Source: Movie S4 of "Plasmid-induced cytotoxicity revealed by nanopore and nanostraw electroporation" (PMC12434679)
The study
The authors deliver GFP plasmids into clonal beta cells (rat insulinoma INS-1 832/13) through nanopore or nanostraw membranes using mild electrical pulses, and compare substrates immediately and 48 h after transfection.

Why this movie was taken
To follow live cells after transfection. Cells were nanoelectroporated with an eGFP plasmid on alumina-covered nanostraws (nanostraws-Al), resuspended, and reseeded in an ordinary 24-well plate (7300 cells/cm2), so no nanostraws are in view. Imaging began about 45 min after seeding, in the incubator, every 20 min for 50 h (151 frames). This is label-free phase holographic microscopy shown as one tilted 3D surface: colour is a scale in µm from -1.7 (pale yellow) through orange and red to 28.2 (white), not fluorescence; GFP is not shown. Scale bar 200 µm. The stage moves between wells between images. Other movies show untreated, other-substrate and no-plasmid cells.

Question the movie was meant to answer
How do individual cells behave on the culture plate during the 50 h after this treatment?

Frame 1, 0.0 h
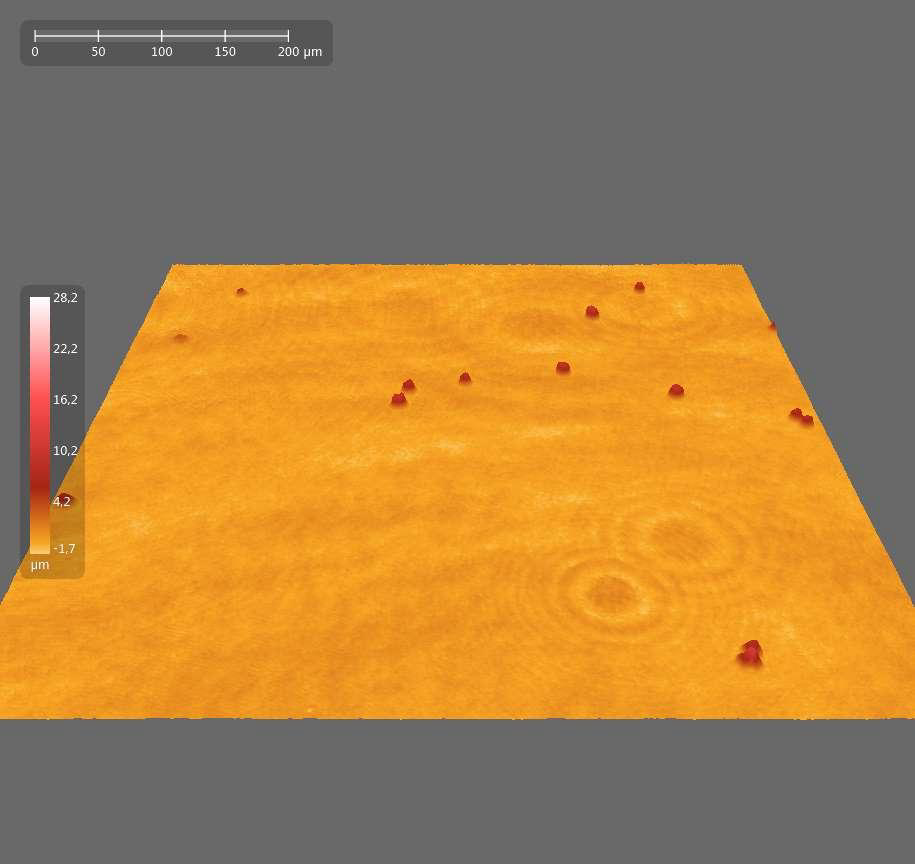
These are INS-1 832/13 cells, a rat insulinoma line that makes and secretes insulin in response to glucose and normally grows as adherent, epithelial-like islands. To settle, each cell must bind the plastic through integrins and adsorbed matrix proteins, then spread by actin-driven protrusion; neighbours later join through cadherins. These cells have also just been through nanoelectroporation, in which pulses focused at the nanostraw tips transiently open the membrane to let eGFP plasmid in, followed by detachment and reseeding. They must therefore have resealed their membranes and restored their ion gradients to survive. The movie tests whether they can still attach, move, divide and stay alive; it cannot show which cells express the plasmid.

About 45 min after seeding, the population is sparse and barely attached. Roughly a dozen cells or small groups stand as compact, steep-sided mounds, mostly about 4–10 µm on the phase-derived scale, without visible flat lamellae, as expected when cortical tension still outweighs adhesion. Most are single, with two close pairs and a taller, lumpy body nearest the viewer that is probably a small clump. One very low object may be debris or a damaged cell. The ringed patterns are probably out-of-focus material, possibly floating cells. Viability cannot be judged from shape alone yet.

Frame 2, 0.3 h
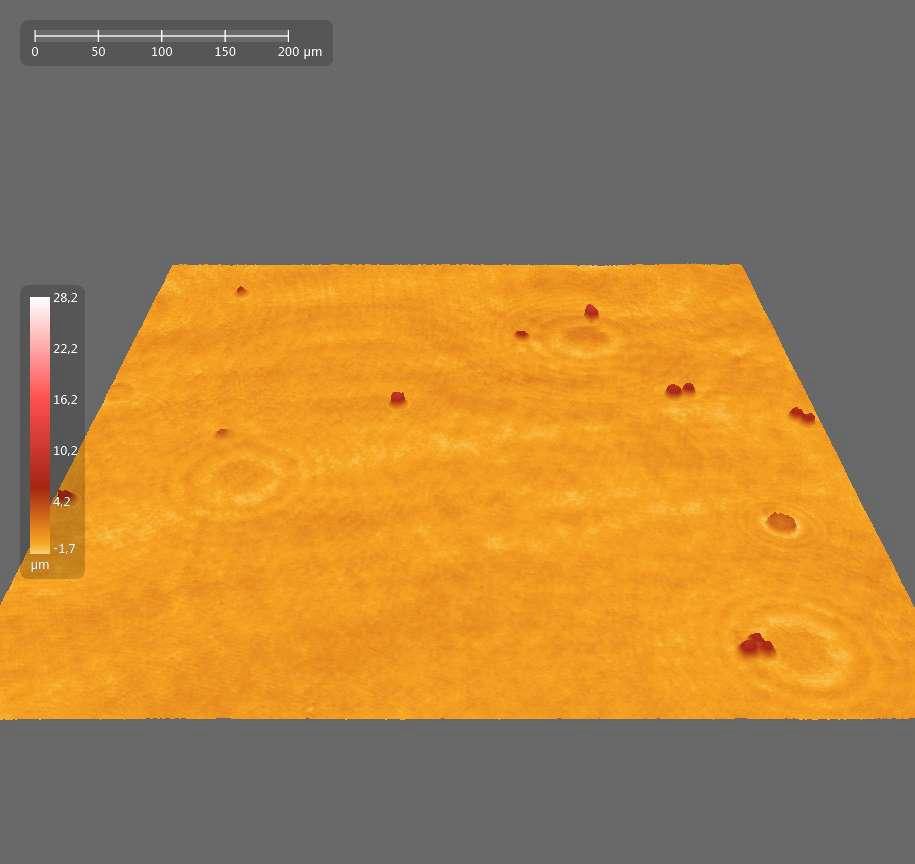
The population is sorting into cells that hold the plastic and cells that are still loose. Within 20 min, about half of the original mounds keep their positions, including the pair at the right edge and one member of the central pair. That member's partner and several single cells have gone, while others appear on previously bare plastic. INS-1 cells crawl too slowly to explain such jumps, so unattached cells were probably carried by medium stirred as the stage moved. The cells that stayed have probably formed early integrin contacts, though none shows a spread lamella yet.

One stationary cell now has a close neighbour. With no obvious loss of its own size, chance arrival is likelier than division. The nearest clump has become lower and wider, resolving into about three rounded cells. A cell perched on the others probably slipped onto the plastic, which supports the earlier clump reading. The ring patterns have also moved, strengthening the case for floating cells or debris above focus. Disappearance here therefore does not mean death.

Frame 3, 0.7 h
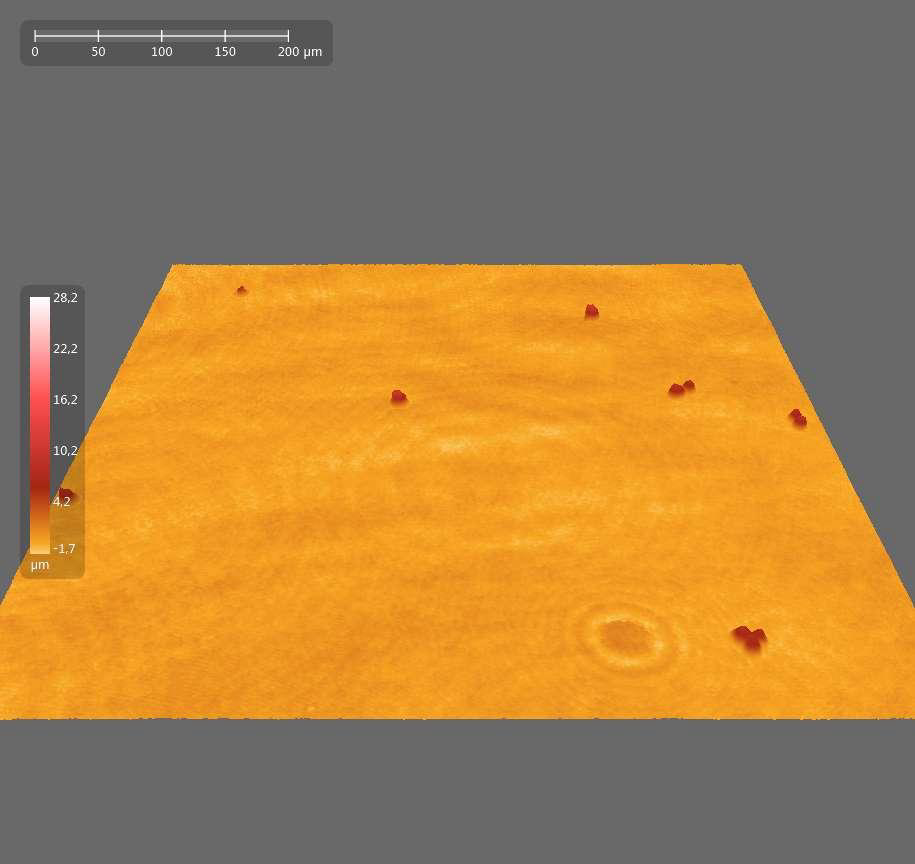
The cells still on the plastic are now holding their places, and those in contact are rearranging against one another. Four single cells and all three small groups stay essentially where they were. Two small or low bodies have gone, no new cell has settled, and the out-of-focus ring patterns have shifted again, so the medium still probably carries loose cells or debris. Staying put through this stirring suggests early integrin anchorage.

Within the groups, the right-edge pair pivots, with one cell swinging around its partner by less than about a cell diameter. The pair that formed in the last interval, just inside the right edge and called the central pair from here on, closes its narrow gap, and the trio reorients while staying together. Neighbours therefore probably hold each other, perhaps by early E-cadherin contacts, while their hold on the plastic remains weak enough to let them roll or shift. Cortical contractility or fluid drag could drive this. Because no cell has flattened or extended a visible lamella, it is not yet clear spreading or crawling.

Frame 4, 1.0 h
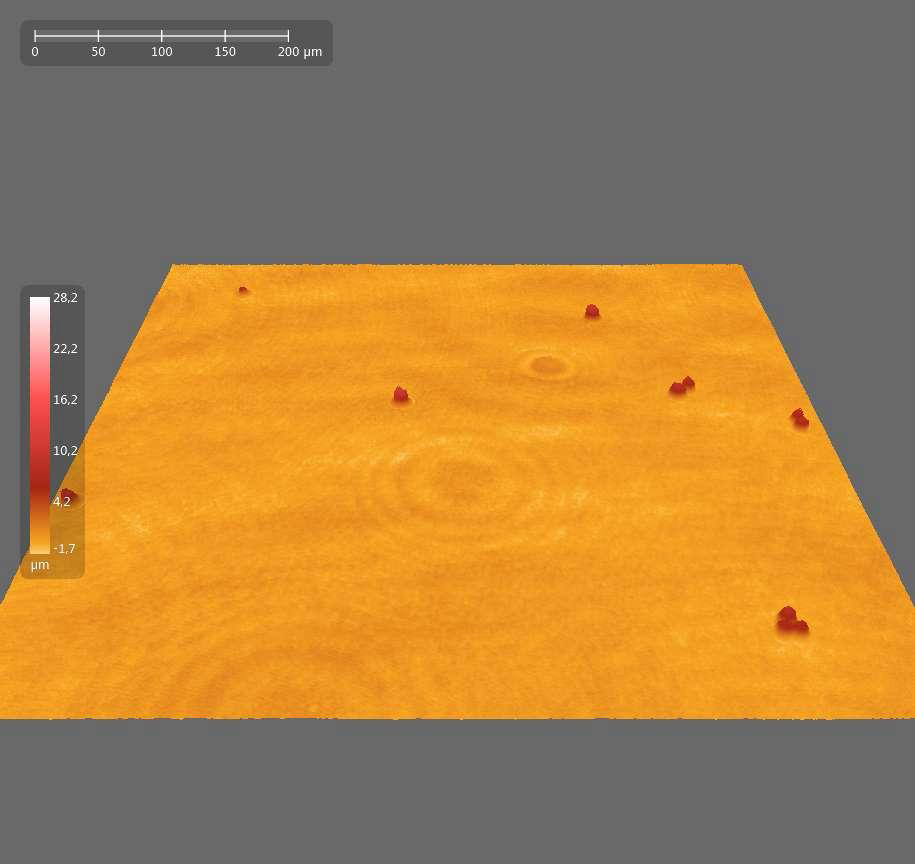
Adhesion between cells now appears to outpace adhesion to the plastic, at least in the trio. The three cells travel together by roughly one to two cell diameters and turn as they go, ending with one cell behind two others instead of two behind one. A shift of this size in 20 min is fast for INS-1 crawling, and no cell shows a leading lamella, so medium flow probably slid or rolled the cluster. The trio's earlier steadiness was therefore not firm anchorage. Its cohesion fits early cadherin contacts, or links that survived incomplete dissociation.

The single cells and both pairs barely move, so they probably grip better, although flow may differ across the well. They remain compact, with cortical tension still apparently resisting spreading. No cell joins or leaves the visible group, while the out-of-focus rings change position again, consistent with some material still being suspended.

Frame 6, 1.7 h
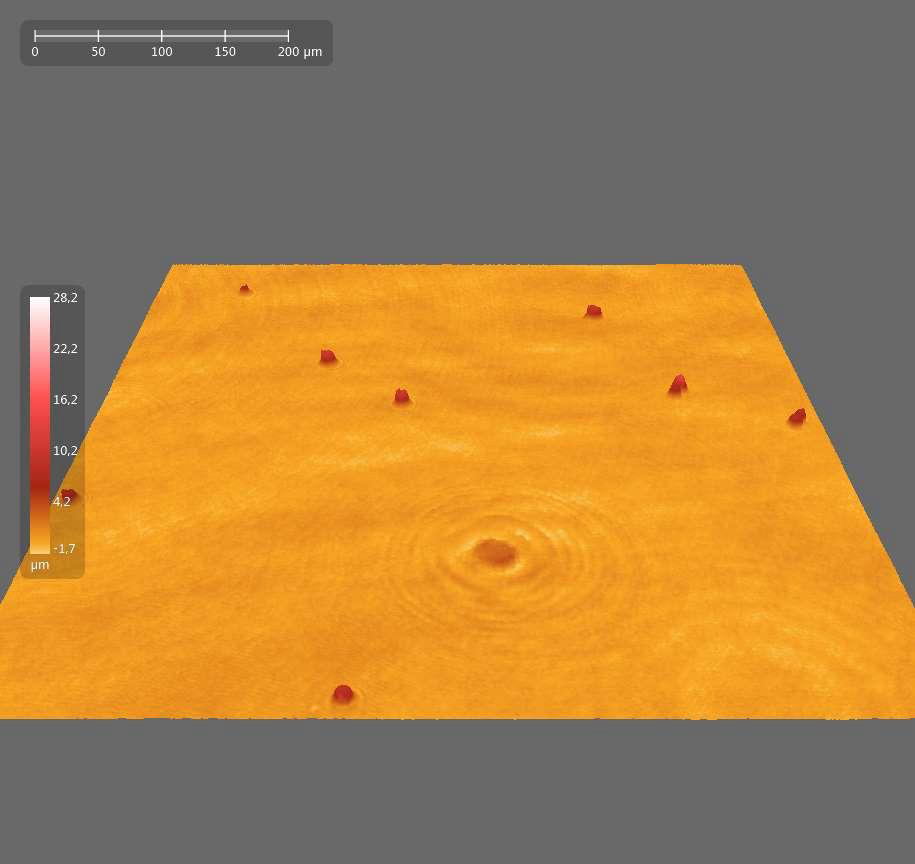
Cell-cell cohesion did not secure the trio to the plastic: the three cells turn slightly over the first 20 min, then the whole cluster disappears from its place within the next 20. That is too abrupt for crawling, so they were probably lifted or swept away together, which supports the earlier inference of weak substrate adhesion. A strong out-of-focus ring now nearby could be a suspended clump, but it cannot be identified as the trio.

Attachment continues elsewhere. On the far side a newcomer settles at 1.3 h between two established cells; 20 min later the body there has shifted slightly and is broader and clearly bulkier, so a second cell may already have joined it. Another newcomer appears close to the near edge. The central pair draws together into one taller mound with an optical thickness above about 10 µm, probably one cell riding onto its partner, although loss of one and rounding of the other is possible. The right-edge pair also turns and compacts. The established single cells hold position, but none has a clear lamella, so firm spreading has yet to begin.

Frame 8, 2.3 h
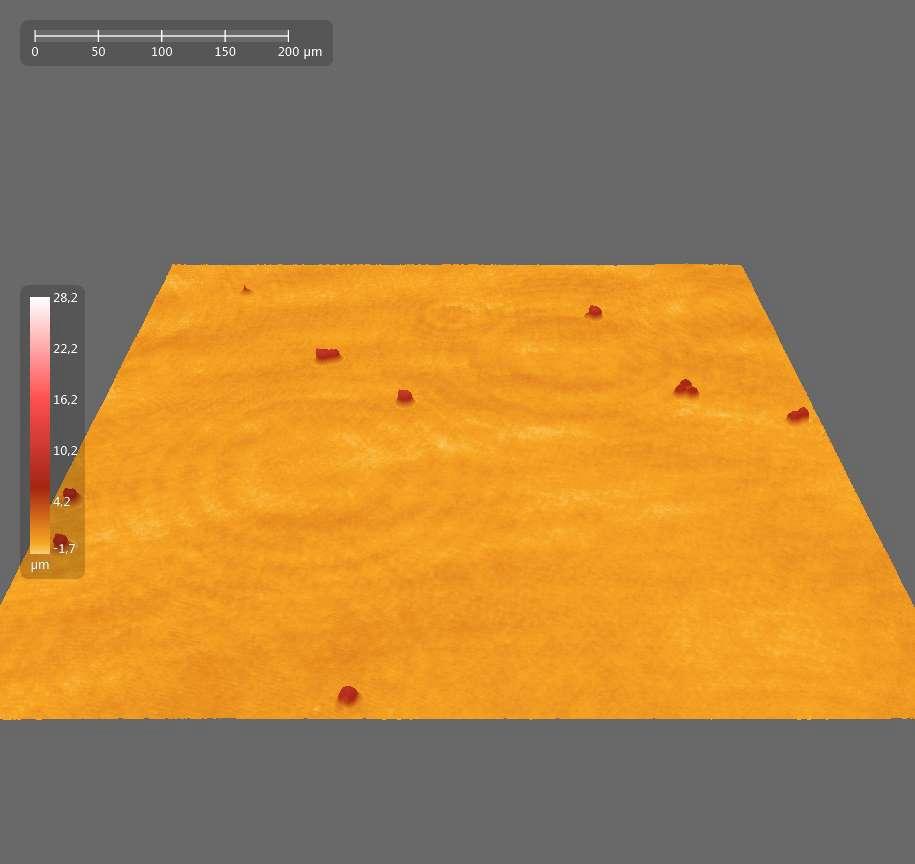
The cells remaining on the plastic are now opening out into small side-by-side groups, probably as substrate grip catches up with cohesion. The central tall mound lowers and separates into two bodies, then shows three lobes 20 min later. This supports the earlier idea of one cell riding on another and argues against loss of a partner. The third lobe could be a hidden cell, a newcomer or a bulge. The right-edge pair also becomes distinct again.

The far-side body becomes two unequal touching lobes within 20 min, then a low bar about one and a half times its 1.7 h width. Most of its growth in bulk came earlier, between 1.3 and 1.7 h, and changes comparatively little as it opens. Two cells that had already met are therefore probably rolling side by side; division is less likely, because the lobes are unequal and the extra bulk arrived from outside.

A newcomer appears at the left edge, so settling continues. The tiny far-left body, steady until 2.0 h, shrinks to a sliver by 2.3 h, fitting a damaged cell or debris. The other established cells remain compact and nearly still, with no clear lamellae.

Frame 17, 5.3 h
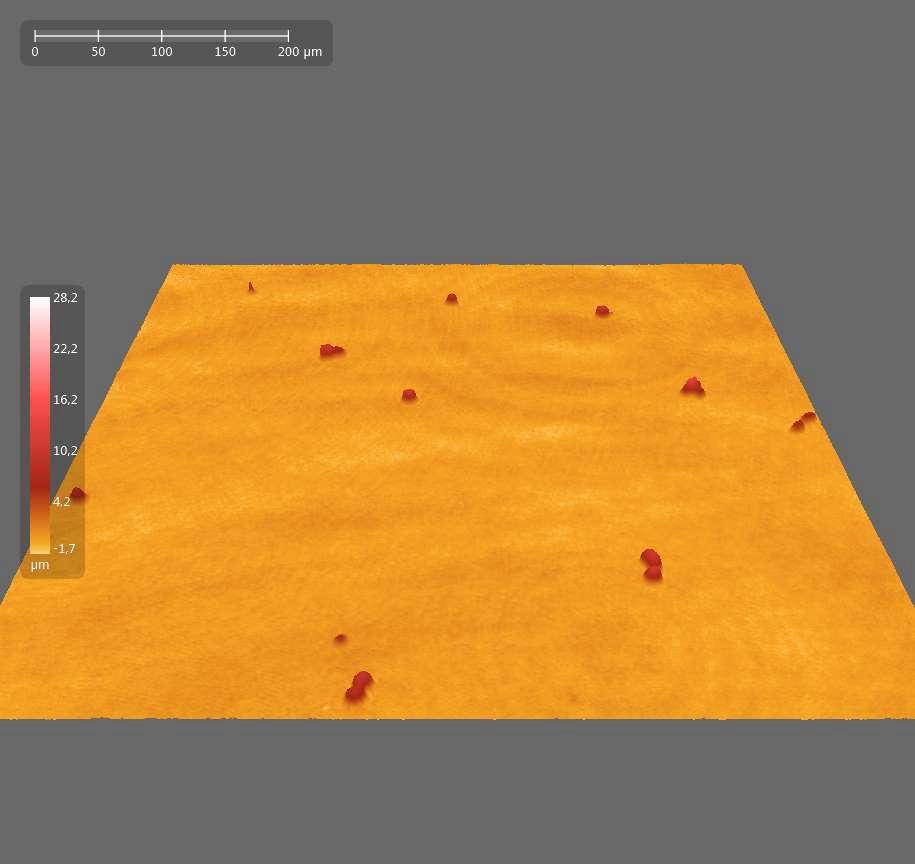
Groups on the plastic are growing by capturing drifting cells, while cortical tension still outweighs spreading about 6 h after seeding. The near-edge cell stays single until 3.7 h, then has a partner at 4.0 h. One body keeps the original position and size and the optical volume of the group doubles, so docking is the clear reading: a dividing cell would only share out what it had. The two pivot around each other by 4.7 h but stay joined, suggesting that their contact, perhaps cadherin-based, holds better than their grip on the plastic.

The central trio strings out, then gathers into a peaked mound by 3.3 h and stays mostly compact. The far-side pair compacts and extends again, while the right-edge pair opens only late. Cortical actomyosin probably drives this reshaping, though rolling could contribute.

Arrival is often reversible: the 2.3 h left-edge newcomer is gone by 2.7 h and others vanish within a frame or two. A small low body that lands behind the near-edge cell at 2.7 h stays, a far-side cell persists from 4.7 h and a large doublet lands at 5.3 h. The established single cells hold position without clear lamellae.

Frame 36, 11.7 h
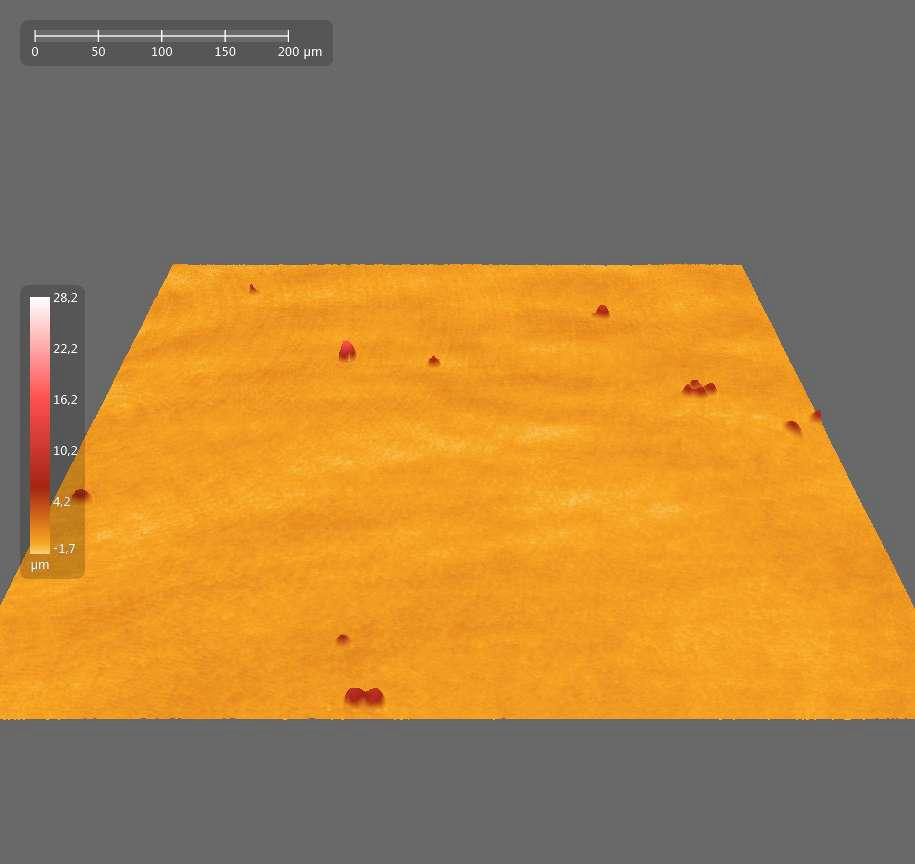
About 12 h after seeding, the cells' hold on the plastic still looks reversible. The large doublet is gone by 5.7 h, within 20 min of being seen. At the same time the central single cell gains a small partner: its own body is unchanged, the joint optical volume rises by more than half, and the partner switches sides within 20 min, so this is docking, not division. The two draw apart by 8.3 h and both are gone at 8.7 h. A long-resident far-side cell also disappears between 10.3 and 10.7 h. Earlier steadiness was therefore not proof of lasting integrin anchorage; detachment and transport in the medium is likelier than crawling, and death before release cannot be excluded. One small body that arrives at 10.0 h remains.

Cell-cell contacts are also dynamic. The right-edge partners part by 5.7 h, and from about 10 h the nearer one lengthens into a taper. The near-edge pair pivots without separating. The central trio opens from its peak and shows four rounded lobes by 9.7 h, so it holds at least four cells. The far-side pair gathers within the last 20 min into one narrow mound above about 10 µm, probably one cell riding on the other, although its spiky top may be partly a reconstruction error.

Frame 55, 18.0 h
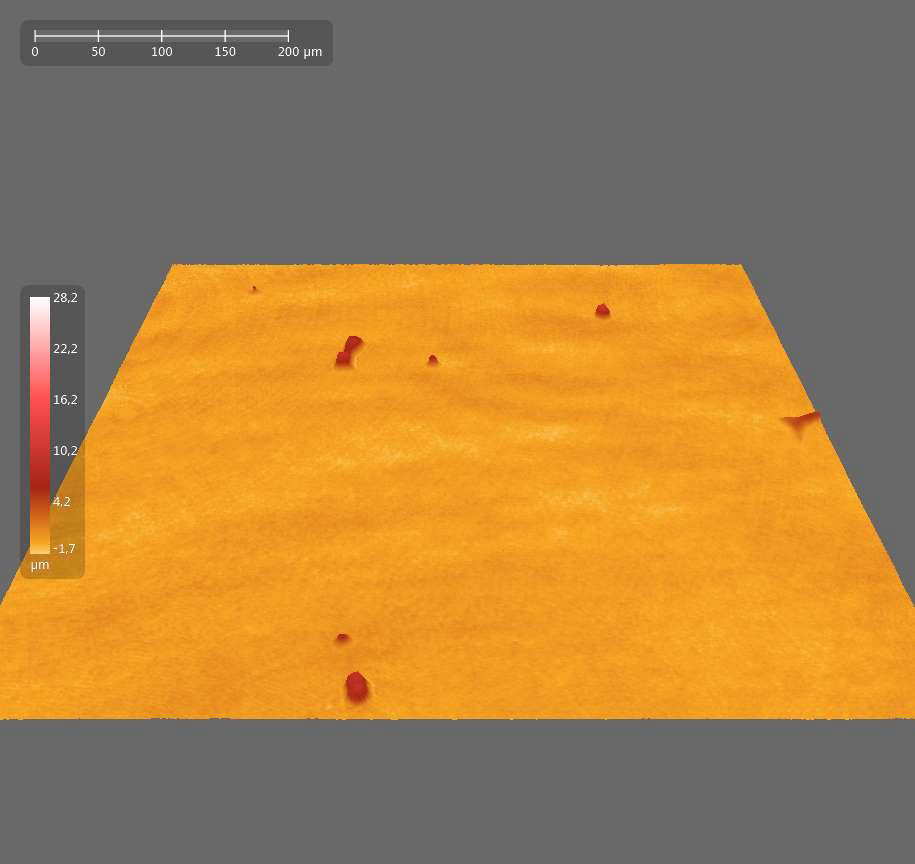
Two cells at the right edge are now spreading, the clearest sign so far that adhesion and actin-driven protrusion are overcoming cortical tension. The nearer one, already tapering, stays elongated and thins through 17 h without being swept away, while its neighbour extends a point toward it. From 17.7 h they form one low, three-pointed shape with tapering extensions, probably after touching again. Integrin contacts and new matrix probably support this, and spreading of this kind implies living cells with a working cytoskeleton.

Elsewhere grip still fails: the central group opens into four bodies at 12.3–12.7 h and is gone at 13.0 h, released as a unit. The left-edge cell shrinks and disappears in the last hour, so death or detachment are both possible.

The far-side group captures another cell or small doublet. Its mound stays single until 15.3 h, when a rounded body lies a short way off; at 15.7 h that body is gone and the mound has gained nearly its whole volume. The enlarged mound then opens by 18.0 h into two joined lobes, which must hold at least three cells. The near-edge pair pivots and ends as one mound; its brief spikiness at 14.7 h is probably a phase-reconstruction error, since two rounded lobes return. Small singles remain compact.

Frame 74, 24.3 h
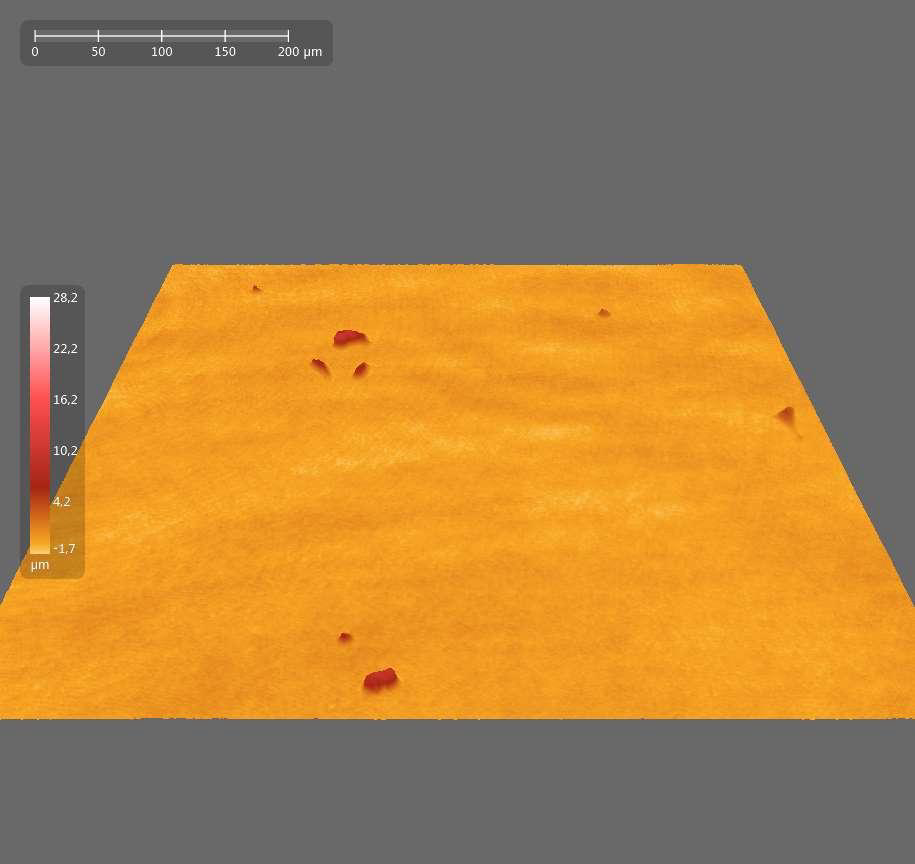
The far-side group is spreading out and still gaining cells from the medium. Its joined lobes draw into a dumbbell from 17.7 h; the front lobe flattens and widens through 19.7 h, starts to split at 20.3 h and by 21.3 h is two small, similar-sized bodies, which separate and lengthen through 24.3 h. The front lobe stays low throughout, without the rounding that precedes mitosis, and the group had just captured cells, so two neighbours crawling apart fits better than division. At 20.0 h the rear lobe suddenly becomes taller and the optical volume of the group rises by about half, probably another docked cell or clump, though no approaching body was caught. Its later broadening fits several stacked cells opening out.

Spreading at the right edge proves reversible: the three-pointed shape persists to 19.0 h, then leaves one visible cell that compacts by 22.3 h and flattens again into a triangle with a thin tail. Its partner may have left the field.

The far-right single loses about two-thirds of its optical volume between 20.0 and 20.3 h without widening, which fits rupture or loss of one of two cells, not spreading. A small central body disappears after 23.0 h, probably detached. The near-edge pair keeps pivoting while joined, so cohesion still outlasts substrate grip.

